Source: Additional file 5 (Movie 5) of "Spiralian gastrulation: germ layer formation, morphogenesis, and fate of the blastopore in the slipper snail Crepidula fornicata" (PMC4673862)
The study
The authors use lineage tracing and live imaging in embryos of this marine snail to follow the cells around the blastopore, the site where endoderm and mesoderm are internalised, and to learn which tissues they form. A cap of small cells (micromeres) lies over large yolky cells (macromeres).

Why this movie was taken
It is the last of four movies of the blastopore region at successive stages. A live, otherwise unmanipulated embryo, injected as a zygote with UTPH-GFP mRNA (actin-binding domain of utrophin; reports F-actin and outlines cells), is seen in ventral view, with the blastopore facing the viewer. One greyscale panel; brighter means more UTPH-GFP signal. The paper notes that this probe is often brightest in the 4d lineage (endomesoderm). The staging table places Figure 2i at about 120 h after fertilisation (about 20 °C). Time-lapses in the study used 5-10 min intervals; this movie's exact interval and duration are not given. No clock or scale bar is visible in the supplied frames.

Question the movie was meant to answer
What happens to the blastopore opening, its position and the overall embryo shape during this late period?

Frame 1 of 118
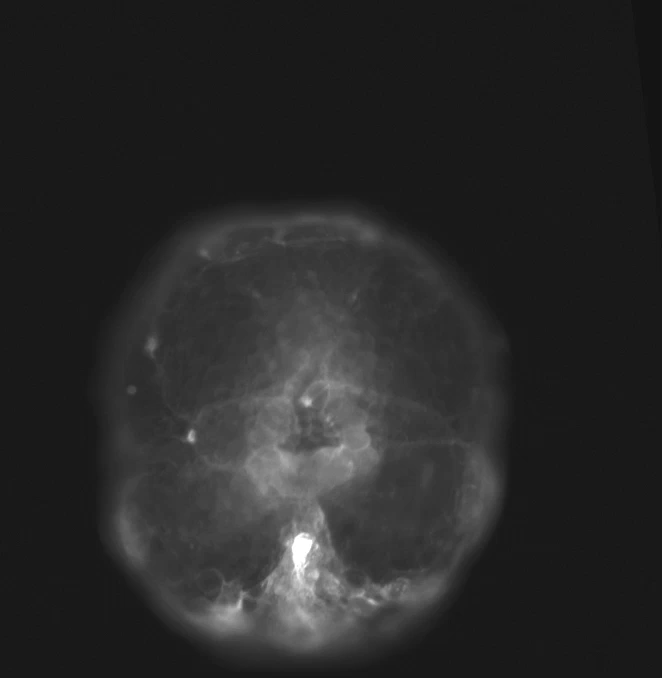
This *Crepidula* embryo, at about 120 h, has been covered by its ectoderm and is entering axial elongation and early organ formation, with the remnant of the blastopore still open on the ventral side. In this species epiboly is finished by about 3.5-4 days (PMC3724503). Earlier narrowing runs from posterior to anterior as 3c and 3d descendants intercalate across the midline at the posterior lip (PMC5603038). The yolk-rich macromeres provide endoderm, and 4d descendants provide hindgut and mesoderm. UTPH-GFP binds F-actin, so it traces cell cortices and junctions without showing contraction directly.

Here the blastopore is a dark gap with a nearly straight posterior lip and a narrower anterior end capped by an actin-rich spot; rounded, actin-outlined cells ring it. Large dim territories on either side are consistent with yolky macromeres beneath a thin epithelium. Behind the rim, an intensely labelled midline cell or cluster sits in a wedge of brighter tissue that widens toward the posterior end; this fits the 4d lineage, although brightness alone cannot prove identity. The embryo is still broad and rounded, about 1.1 times as long as wide.

The movie asks whether this opening closes or persists, whether it shifts along the midline, and how those changes accompany reshaping of the body. In other work on this snail, the mouth forms at the blastopore site.

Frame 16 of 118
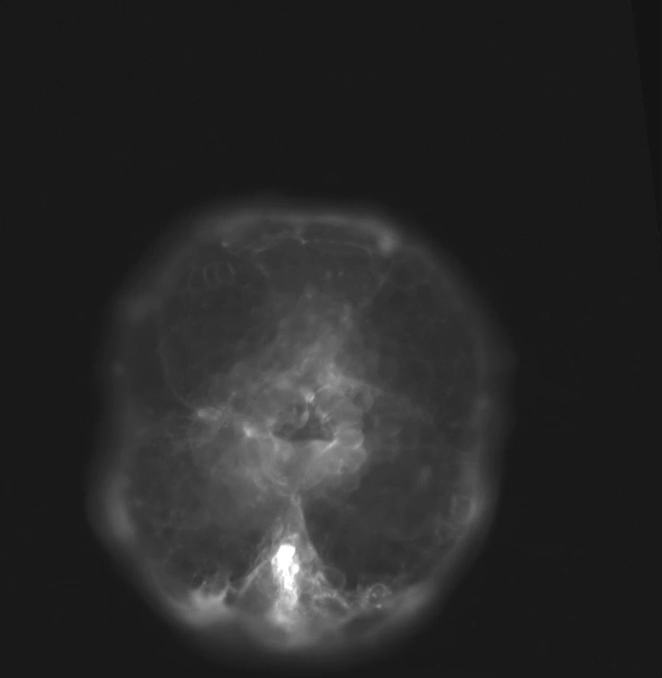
The blastopore stays open and the cells around it remodel its rim. The already straight posterior lip holds its shape while the tall anterior part of the gap shortens and spreads, so the opening becomes a lower, broader triangle with its apex still at the actin-rich spot. The lip moves slightly closer to that spot. This is a change of shape more than sealing, probably through rim cells rounding and rearranging; a labelled strand also appears inside the gap below the spot.

On one flank, the outline of a large rounded territory fades as more textured labelled tissue appears there, and an actin focus forms between the flank and the rim by the end. Small ectodermal cells may be crowding toward the opening over the yolky macromeres, although a focus change could contribute.

The candidate 4d domain lengthens posteriorly from a compact patch into a midline streak, perhaps as cells divide or spread. Its front edge also draws back, so the gap between it and the posterior lip grows by about a quarter. The embryo turns slightly, about 6° in the plane of view, so sideways shifts of midline structures are not evidence of migration. Overall body shape barely changes.

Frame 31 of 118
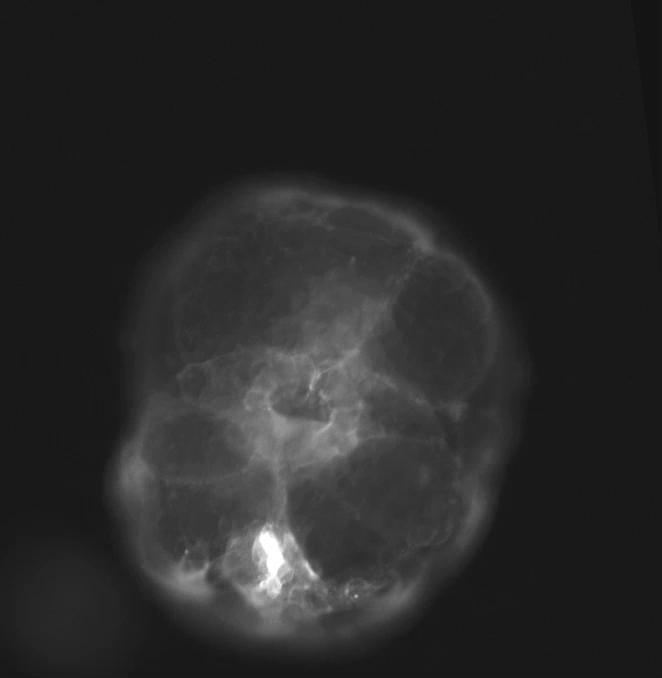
The blastopore stays open while the yolky cells around it bulge, so the embryo becomes lobed and slightly longer along its midline. A rounded territory rises beside the anterior midline early in the interval, meeting its neighbour along an actin-lined border; furrows then sharpen on the opposite flank. These are probably macromeres or large yolky derivatives rounding up, although changes in tension or focal depth could also expose their borders.

The focus beside the rim joins or fades into a ring of rounded lip cells, while the flank's outer focus shifts outward and fades. Textured tissue recedes there and round yolky territories reappear, so my earlier suggestion of sustained ectodermal crowding is weakened.

The opening does not clearly narrow further: the posterior lip remains straight, and the anterior actin spot becomes a wavy line running forward. The candidate 4d domain keeps its length and broadens, as a rounded cell outline appears against one side of the bright core; new cells or rearranged ones would both fit. Its front edge lies a little farther from the lip, and the tissue between them thins to a midline strand.

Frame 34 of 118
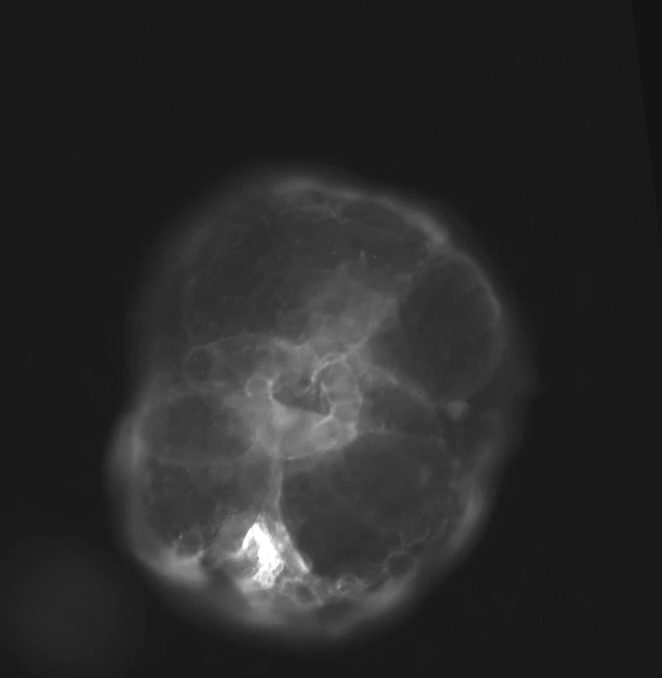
The strongest change is in the candidate 4d domain, where the cells alter their shape or arrangement while the blastopore stays open. The actin-rich midline patch is compact at first. Midway through the interval it opens at its anterior end into an inverted V, with a new arm running toward one flank that is still there at the end. An endomesodermal cell may be extending or shifting sideways, or actin may be building up along a neighbouring border. Division is possible, but no cleavage furrow is visible, and a change of focal depth could also bring the arm into view.

At the blastopore, the wavy anterior line curves into a hook around a rounded lip cell, and borders between cells along that side become clearer. The outer edge of the posterior lip also becomes smoother. The rim is probably organising into a more coherent collar, but the opening does not measurably narrow. The midline strand to the lip persists, and the lobed body shape is essentially unchanged.

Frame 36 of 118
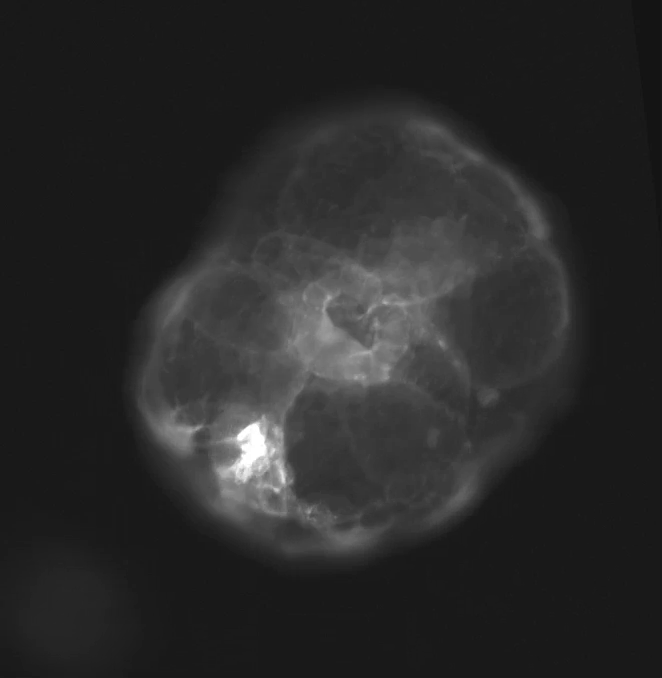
The embryo turns as a unit, by about 20° in the last single step, and travels about a sixth of its length, while its internal arrangement stays intact. The blastopore, candidate 4d domain, midline strand and yolky territories all swing together, so this is not migration of the opening or of mesoderm. A blurred object lying beside the embryo stays essentially where it was, so the embryo moved within the dish rather than the whole field being shifted. It had already been rotating slowly the same way, by about 18° since the first frame. Ciliary beating is a plausible motor: in this species some epidermal cells are ciliated from about 90 h and cells at the posterior lip by 117-120 h (PMC5603038). No cilia are resolved here, and a twitch or passive drift remains possible.

The blastopore remains a triangular gap of similar size, with its posterior lip and the hooked actin line on the opposite rim intact. The candidate 4d domain keeps its strand to the lip, but its inverted V is less distinct, the bar beside the large yolky cell resolves into small cell outlines, and a thin labelled line toward the flank becomes clearer. Because these differences are clearest after the turn, a slight tilt probably explains much of them, which weakens the case for a sustained cell extension.

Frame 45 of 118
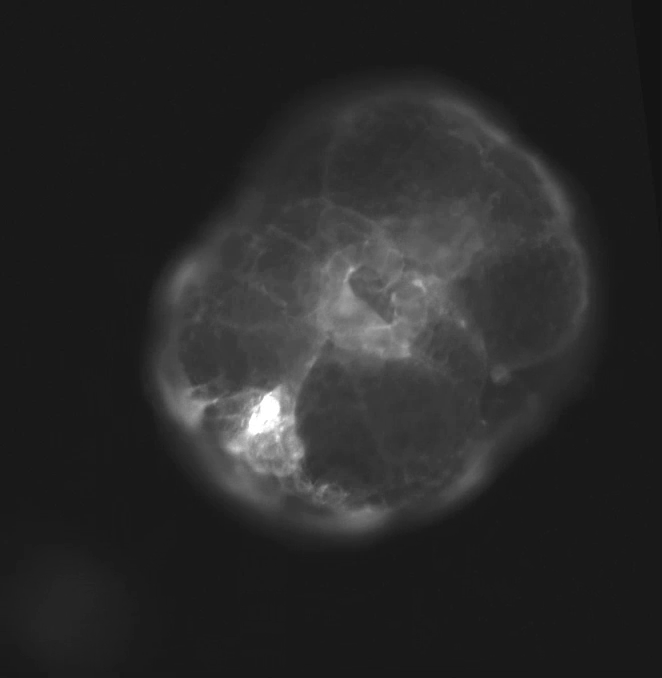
The cells of the candidate 4d domain regroup while the blastopore stays open. Its ragged, actin-rich patch condenses into a compact core, and the small outlines behind it become a rounded cluster beside the large yolky macromere. Most of this happens early, and the cluster then persists. Rearrangement or rounding of endomesodermal cells would fit, but no division is resolved and some tilt may contribute.

The thin line toward the flank persists and is joined by finer strands, forming a fan between the core and the actin-rich patch at the flank's edge. My earlier emphasis on tilt now looks too strong: these are lasting borders or cell processes, though nothing shows them pulling.

On that same flank, the smooth outline of a yolky territory gives way to several crossing borders, probably overlying ectodermal cells. At the blastopore, the hooked actin line comes apart into a midline border between two anterior rim cells and a bright cap on the far side of a rounded lip cell. As these cells settle, the opening becomes slightly lower from front to back, so the collar's rearrangement does carry a little narrowing. Overall body shape is little changed.

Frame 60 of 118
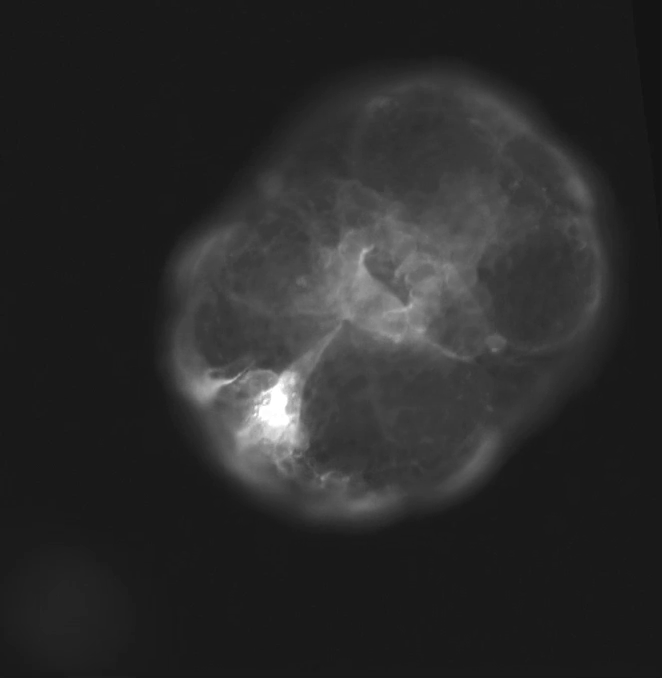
The tissue linking the candidate 4d domain to the blastopore consolidates while the opening settles into a transverse slit. The thin midline strand broadens gradually into a tapered, actin-labelled wedge ending at the posterior lip. In earlier lineage tracing, the hindgut-forming descendants of 4d elongate along this ventral midline, just behind the future mouth (PMC3724503), so the wedge is probably the intestinal rudiment; a focal shift could also reveal more of that tissue.

The rounded cluster behind the bright core persists through most of the interval and is sharpest, as an actin-rimmed ball, about two-thirds of the way through. It then loses its separate outline as label becomes more continuous across both. Compaction or overlap in depth could explain this; no division is resolved. Toward the flank, the fan of fine strands gives way to a stronger line and an arched cell border.

At the blastopore, rounded rim cells crowd in opposite the still-straight posterior lip, and the opening spreads a little from side to side with almost no further loss of height. The slit lies across the body axis and looks oblique only because the embryo has turned. On the same side, a border sharpens between the large macromere and a neighbouring territory that later gains labelled texture, perhaps as surface cells spread there. The embryo drifts slightly, but remains broad and lobed.

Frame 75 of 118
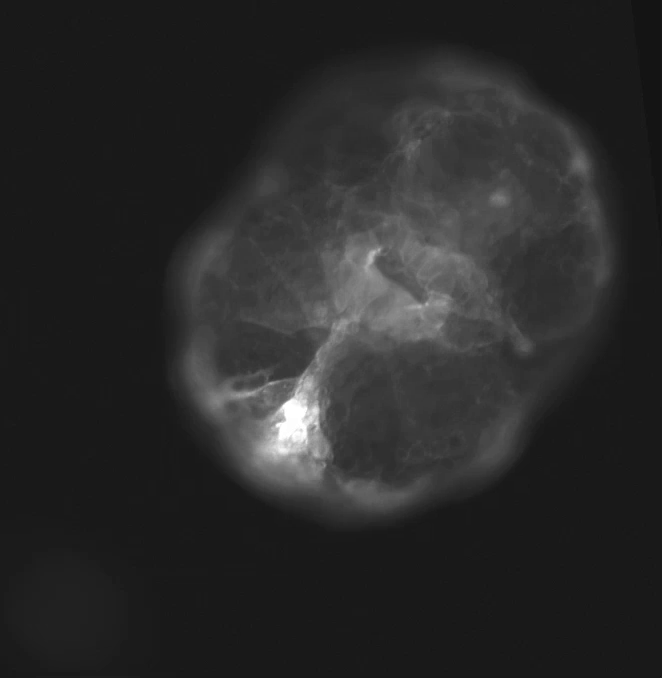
The rim cells in front of the blastopore change from rounded to tall and narrow, and the tissue behind it becomes a continuous band of small cells. Opposite the straight posterior lip, actin-labelled borders multiply and line up side by side, until by the end the anterior rim is a palisade of slender cells fanning out from the slit. They are probably packing into a columnar epithelium; whether they are constricting at the opening is not resolved, and the slit barely changes height.

The smooth wedge behind the lip gains cell-sized outlines from the core forward and is joined to the lip by about two-thirds of the interval; the band then thickens slightly. Cells of the probable intestinal rudiment may be extending or intercalating between the macromeres, although individual cells cannot be followed. A rounded cell outline also emerges where the core meets the large macromere, then becomes less distinct. Even so, the core's front edge lies farther from the lip than before.

Late on, actin outlines a cup-shaped cell at one end of the slit, and a short labelled projection extends from the adjoining lip tissue toward the flank. Anteriorly, one large yolky cell rounds and gains a sharp border early, then a fine actin mesh replaces it, perhaps overlying ectoderm, while a compact actin focus appears on the midline. The embryo stays broad, though one lateral notch softens.

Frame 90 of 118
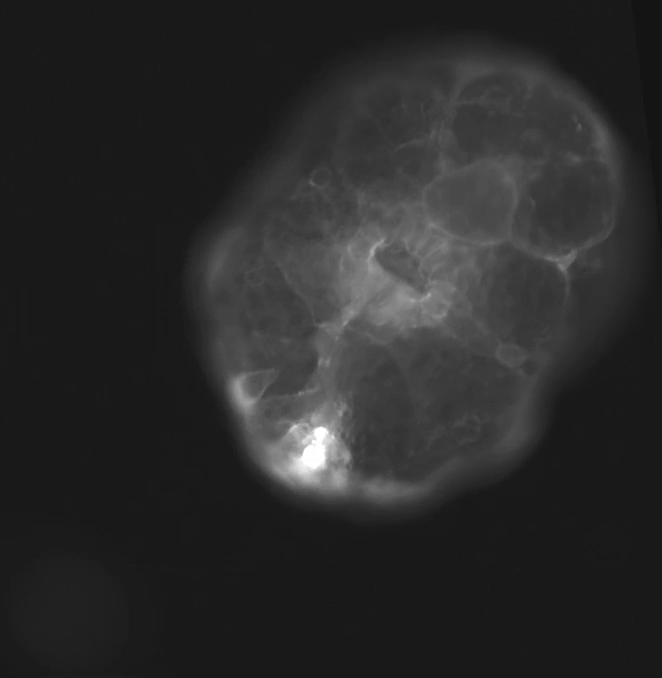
A large yolky macromere on the anterior flank probably cleaves in two while the candidate 4d domain draws away from the still-open blastopore. The cell is a single rounded territory at first. A faint border then crosses it and strengthens steadily, and the outer surface notches where the border meets dense actin as the two halves round up. Tilt or a focal shift may help, since other yolky cells come into view at the same time, but the notch and the two new contours suggest real cleavage. In other embryos of this species the endodermal macromeres have divided by early organ formation (PMC5603038).

On the midline directly in front of the blastopore, the fine surface texture fades and a large, smooth cell emerges beneath it and rounds up. The body is longest and most lobed here, about 1.27 times as long as wide.

The band from the 4d domain gradually loses label and thins to a beaded strand, while the actin-rich core condenses posteriorly, farther from the lip and off to one side. Stretching, cells leaving the band, or its sinking deeper would fit. Beside it, the flank process becomes a wedge-shaped cell at the embryo's edge.

The lip's lateral projection resolves into a small rounded cell outline. The slit opens slightly from front to back, so constriction is not continuing, and the anterior palisade persists.

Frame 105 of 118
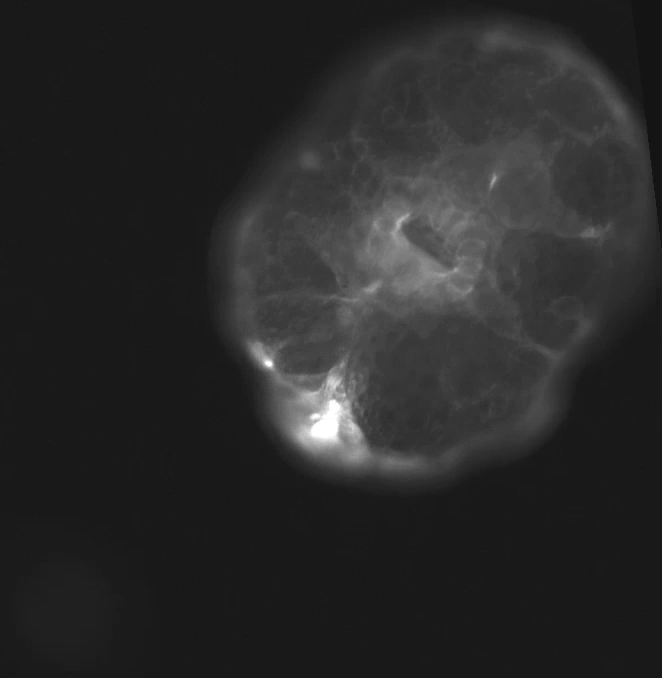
A large yolky cell just in front of the blastopore divides. The smooth, rounded cell on the anterior midline indents about a third of the way through, first on the side facing away from the opening, so that it looks heart-shaped. The furrow crosses the cell within about five frames, leaving two rounded cells separated by an actin-labelled border. That border shrinks to a short bright streak, probably remaining furrow or midbody-associated actin. The cell's earlier rounding was therefore probably mitotic rounding. The daughters then lose contrast, probably as they flatten or sink.

The band between the candidate 4d domain and the lip loses its continuous outline. Its anterior end becomes a tapered stub aligned with a line toward the flank, probably the embryo's right if the view is not mirrored. In this species the front of the intestinal rudiment extends rightward as a spike during the fifth day (PMC3724503), which would fit. The band's posterior end gathers into a cone on the actin-rich core. Cells may be separating or moving deeper, but the core retreats little farther. The wedge-shaped edge cell condenses to a bright focus, suggesting contraction or a change in depth.

The blastopore persists as a transverse slit, with rounded lip cells clearer at one end; it neither closes nor shifts detectably relative to its neighbours.

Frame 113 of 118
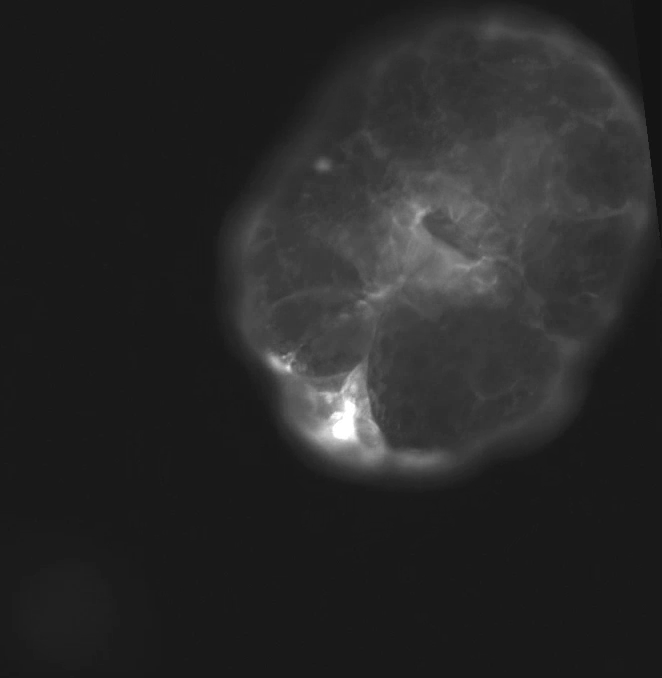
The large yolky cell completes its division: the bright actin streak between its daughters fades steadily and is almost gone near the end, as expected when furrow or midbody actin disperses. The daughters then blend into the surrounding tissue, probably by flattening, though sinking out of focus would look similar.

The candidate 4d domain stays attached to the lip region. Its ragged cone sharpens into a straight-sided wedge, and a fine line along the large macromere's edge links its tip to the stub near the lip. This weakens my suggestion that the band's cells were separating: a thin connection or shared border remains, although the core lies slightly farther from the lip. On the flank opposite the large macromere, several borders converge on the stub, dividing the yolky tissue there into narrow wedges. An oval cell outline becomes clearer beside the bright core, while the compact focus at the embryo's edge breaks into several small spots late, so its condensation was not sustained.

The blastopore remains open. The narrow cells opposite the straight posterior lip keep their radiating borders, so the columnar anterior rim is a lasting arrangement, but no inward movement is resolved. The embryo drifts slightly and stays broad and lobed.

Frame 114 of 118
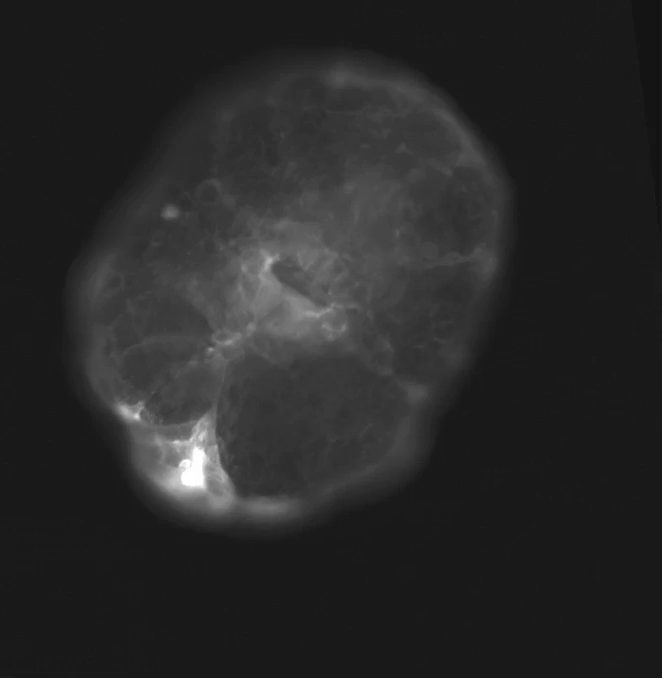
The embryo's tissues hold their arrangement over this single step, while the whole embryo shifts sideways without measurable rotation. The blastopore, candidate 4d domain, lip stub and yolky territories all move by the same amount, so no cell has migrated relative to its neighbours. The embryo had drifted to the edge of the field, and the blurred object beside it disappears in the same step, as it would if carried out of view, so the operator probably recentred the field; unlike the earlier turn, nothing here suggests that the embryo swam or twitched.

Small cell outlines sharpen in several separate places at once: within the stub near the lip, at one end of the slit, beside the bright core, and as a new ring on the anterior flank. A slight refocus explains this better than simultaneous cell rounding. It does show that the stub contains small rounded cells, supporting the idea that the link between the 4d domain and the lip is at least partly cellular. The blastopore remains a transverse slit of similar size, with its straight posterior lip intact.

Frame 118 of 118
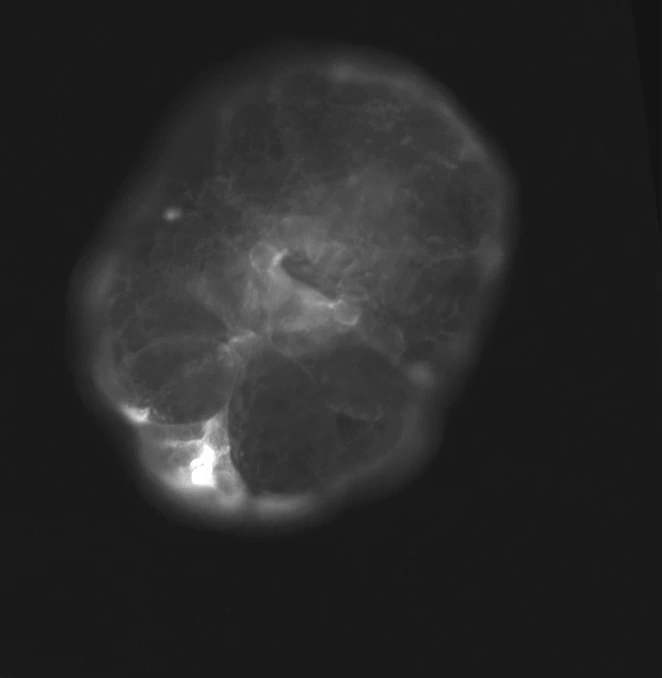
The large macromere beside the candidate 4d domain keeps its rounded outline as the movie ends, while new borders come into view across it. A fine actin-labelled line below the posterior lip becomes clearer, and on the opposite side an irregular bright edge appears over a small dark pocket, strengthening over the last few frames. An early cleavage furrow is possible, but the cell does not notch at its surface, the two lines do not join, and a faint arc had already crossed this territory well before. Overlying cells, a small space opening between them, or a gradual focal shift fit at least as well.

At the blastopore, the cells at both ends of the slit become clearer and rounder, possibly rounding within the rim or coming into focus. The small outlines in the lip stub blur into a short streak and the anterior-flank ring fades, which fits a change in depth.

The candidate 4d wedge keeps its shape and its link to the macromere's edge. The blastopore ends flatter and wider than it began but still open, without clear migration, in an embryo that remains broad and lobed.

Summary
In this embryo, ectoderm surrounds a blastopore above yolk-rich macromeres, while a strongly UTPH-GFP-labelled domain, probably 4d endomesoderm, lies posteriorly. No clock is shown; at the study's usual 5-10 min intervals, 118 frames would span about 10-20 h. By frame 16, the gap is a lower, broader triangle, and the 4d core has begun to draw back from the lip. Yolky territories bulge by frame 31, giving a lobed body. The whole embryo turns about 20° at frame 36. By frame 60 the opening is a transverse slit, and a midline wedge, probably the intestinal rudiment, links the candidate 4d domain to the lip. By frame 75 the anterior rim cells form a palisade of narrow cells. The wedge gains cell outlines by frame 75, then thins by frame 90. A flank macromere probably cleaves around frames 78-88, and a yolky cell in front of the blastopore clearly divides at frames 95-100. Rim rearrangement probably reshapes the opening, but forces and individual rim cells were not followed.

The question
The movie answers this largely. The blastopore does not close; it flattens. From frame 1 to frames 44-77 its front-to-back height falls by roughly a fifth to a quarter, and part of this is regained by frame 90, while its width grows by at least a quarter, so its area changes little. Most of the known posterior-to-anterior narrowing (PMC5603038) evidently came earlier. The opening stays 45-50% of the way back from the anterior edge, and its travel across the view is whole-embryo turning, drift and a recentring at frame 114. The gap between the lip and the front of the candidate 4d core, however, roughly doubles, through core retreat, tissue elongation or tilt. The embryo becomes about 7% longer and 4% narrower (length/width 1.14 to 1.26) and clearly lobed. Later mouth formation is not shown.

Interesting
1. Large yolky cells divide late: one in front of the rim rounds, furrows from one side and leaves an actin streak (frames 90-113), and a flank macromere probably splits before it (frames 78-88). Macromere divisions by this stage are known (PMC5603038); they may help make the body lobed. I am confident of the first division, less of the second, and not of either cell's lineage; lineage dye with nuclear and membrane markers would establish it.

2. The two lips differ: the posterior lip stays straight while the anterior rim changes from rounded cells to a fan of narrow ones (frames 60-77, lasting to 118). The posterior lip is where 3c and 3d descendants intercalate (PMC5603038); the anterior palisade may be an early step in building the mouth. The geometry is clear, the mechanics speculative; laser cuts with recoil measurement, plus myosin imaging, would test this.

3. The candidate 4d link to the lip thickens, then thins, while the core sits off-centre beside one large macromere and the stub points to the opposite flank (frames 60-118). In this species the intestinal rudiment extends to the right on the fifth day (PMC3724503), so this may be early left-right asymmetry of the gut; tilt could exaggerate it. Removing 4d's daughters late does not stop blastopore or mouth formation or elongation (PMC5603038), so the 4d link is unlikely to drive the opening's shape. Three-dimensional imaging of several embryos with 4d labelled would test the asymmetry.

